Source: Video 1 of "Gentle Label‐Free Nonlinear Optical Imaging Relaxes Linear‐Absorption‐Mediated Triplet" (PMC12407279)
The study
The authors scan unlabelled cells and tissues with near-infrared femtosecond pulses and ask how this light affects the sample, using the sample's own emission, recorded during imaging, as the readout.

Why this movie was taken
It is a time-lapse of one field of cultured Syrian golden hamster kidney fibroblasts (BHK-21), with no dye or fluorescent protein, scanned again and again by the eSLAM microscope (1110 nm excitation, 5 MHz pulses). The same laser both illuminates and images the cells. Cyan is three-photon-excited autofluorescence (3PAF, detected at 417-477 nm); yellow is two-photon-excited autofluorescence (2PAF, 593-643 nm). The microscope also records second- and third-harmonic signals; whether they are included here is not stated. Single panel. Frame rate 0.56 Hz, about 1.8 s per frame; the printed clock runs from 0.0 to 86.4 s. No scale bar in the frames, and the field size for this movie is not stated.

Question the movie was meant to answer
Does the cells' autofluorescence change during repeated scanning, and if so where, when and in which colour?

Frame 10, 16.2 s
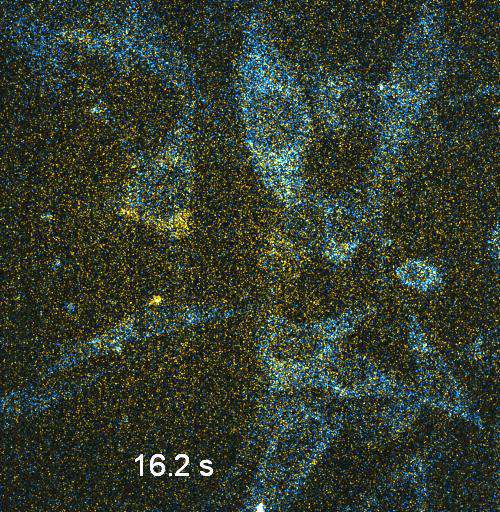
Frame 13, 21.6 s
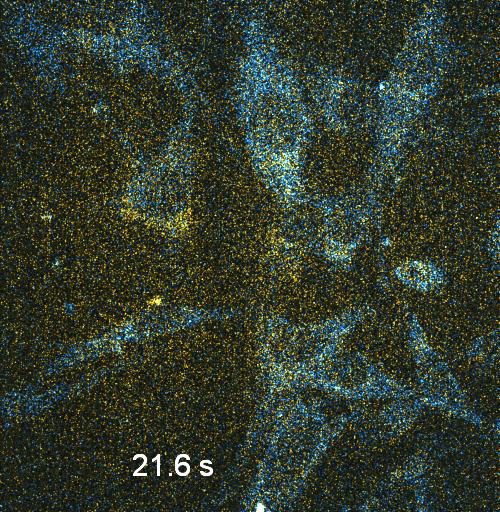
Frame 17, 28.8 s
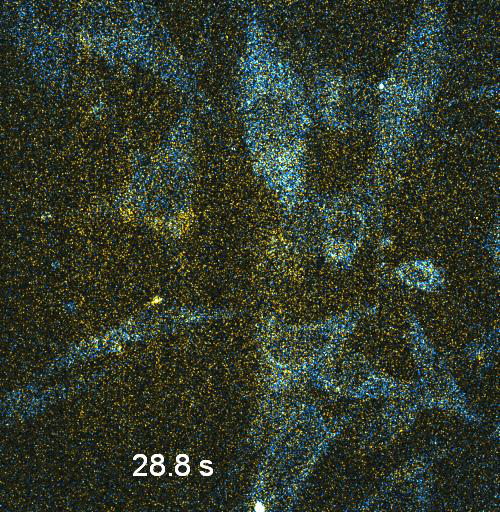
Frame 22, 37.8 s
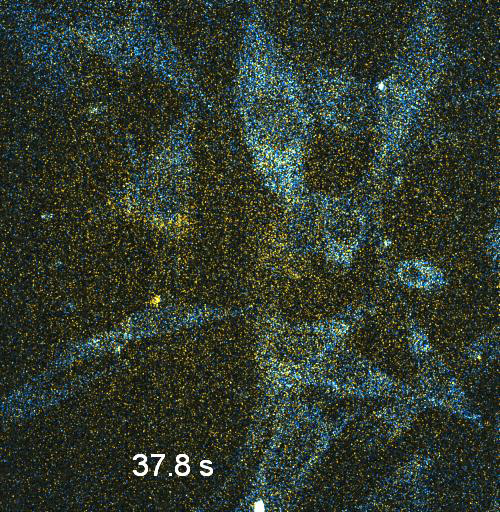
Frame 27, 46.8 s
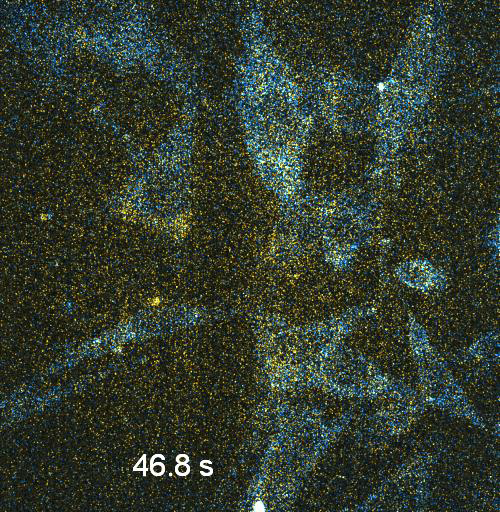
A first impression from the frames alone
Only two of many small puncta grow into saturated emission under the same scanning. Seen: two points become large and saturated in both bands. At least three or four other small puncta beside the triangular cell, visible from the start, persist or fade without growing, and the 2PAF-rich compact spot shrinks. Inference: being a small fluorescent body is not enough to start growth. A particular absorber or lipid-rich content may be needed, and growth may then feed on its own absorption. The non-growing puncta act as controls within the field against a general gain or laser increase. They may lie at other depths and so receive less light.

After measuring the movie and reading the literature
Two of eleven glowing specks flare under scanning
When unlabelled hamster cells are scanned repeatedly with an infrared laser, two of eleven glowing specks grow into white flares while the other nine, some brighter at the start than one of the two, do not.

What could not be tested comes first: the movie holds no absorption, lipid, lifetime, power or depth measurement, so why some specks ignite is inference.

What is seen is clear. Of eleven glowing specks I measured in scanned hamster kidney cells, two become large, saturated flares. Spot A, at the inner edge of the upper-right cell, grows from 3 to about 100 pixels; spot B, cut by the lower border, from 26 to 150-190. Nine do not reach saturation: some are flat, some fade, and one rises slightly. An automatic count also finds only these two, among 11 or 43 detections. Two weaker risers lie elsewhere. The field dims and barely drifts, so laser gain or movement is not the cause.

Starting brightness does not pick the growers. Two non-growers began brighter than A in every channel, although B was among the brightest. In mouse kidney, 16 of 145 specks grew, at 12 separate sites, and brightness did not separate them from the other 129 (AUC 0.50). Half of the kidney growers qualify by area alone, so the exact number depends on the rule. Rat brain had none gaining area among 17. Chicken could not be counted because whole fibres brighten.

Some results go against a special absorber as the sole cause. Kidney growers cluster and are absent from the middle rows, and both hamster growers lie in a central band of columns where cell signal holds up better. Local dose or focus may therefore matter. Yet three specks in that band, one almost below A, did not grow, and in the busiest kidney strip only 5 of 19 white specks grew. Yellow specks never grew in kidney (0 of 34), but p = 0.09.

My reading is sparse, dose-driven photodamage, the authors' heterogeneous white hyper-fluorescence. The claim that being fluorescent is not enough is supported in two movies. Absorber, lipid and self-feeding growth are untested.

The paper marks A in Figure 2a, calls such spots random and point-spreading in Table S5, and proposes near-infrared absorbers. I could read the caption of Figure S7b but not see the plot. A 2014 paper already attributes uneven, spot-like damage to local absorption and links the spots to lipid loss. What remains new is a modest tally of specks that do and do not ignite.

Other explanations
1. Uneven dose or focus (about 40%, can coexist). For: the clustering and central band above; B at the frame border. The supplement puts highest irradiance at the field centre, for homogeneous WHF. Against: three of the five puncta inside the band did not grow, one almost below A; having both growers among those 5 of 11 has a chance probability of about 0.18 (arithmetic), so the band evidence is weak. In the kidney upper strip where growth is common, only 5 of 19 white puncta grew. Depth of each punctum is unknown.
2. Debris or organelle moving into focus (under 5% for both). Against: fixed position, drift <=0.6 px, steady enlargement in both bands.
3. Gain or laser rise (under 2%). Against: field mean falls.
4. Others grow too weakly to detect (about 10-15%). The measure finds A at about 10 SD but misses rises below about 3 SD; three sites rise by 3-4 SD.

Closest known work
Nearest opened: PMC4208781 (PLoS One 2014, passages). Same: repeated multiphoton scanning produces irregular fluorescent spots that grow in number and size; damage 'arises heterogeneously, reflecting local differences in tissue absorption'; spots coincide with CARS lipid loss. Differs: ps pulses near 781 nm, mainly brain sections; no grower/non-grower tally in the passages read.
PMC12407279 (source, opened): same spot A and same absorber hypothesis; no such tally found.
PMC10939229 (keyword passages only): same group's photodamage monitoring; no per-spot comparison seen.
Tiede & Nichols 2006 and Galbraith & Terasaki 2004 are cited in the supplement; not opened.
Left as new: only the count, and the finding that starting brightness does not pick the growers in two movies.

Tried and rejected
My first kidney tally (11 grow, 29 fade, 84 flat of 127) used overlapping classes and did not add up; replaced by an exclusive partition. The 16 kidney growers include 8 by area only, which can include a neighbour's spread, hence 12 sites; with a stricter +60 px area rule only 3 qualify on area. Gain rise, drift and refocusing debris: not supported. Spearman of early contrast against change was negative but regression to the mean is built in; not used. Chicken count discarded because fibres brighten as a whole; there, growers were brighter at the start (AUC 0.84), which reflects lying in bright fibres. Duplicate frames: every adjacent pair differs.

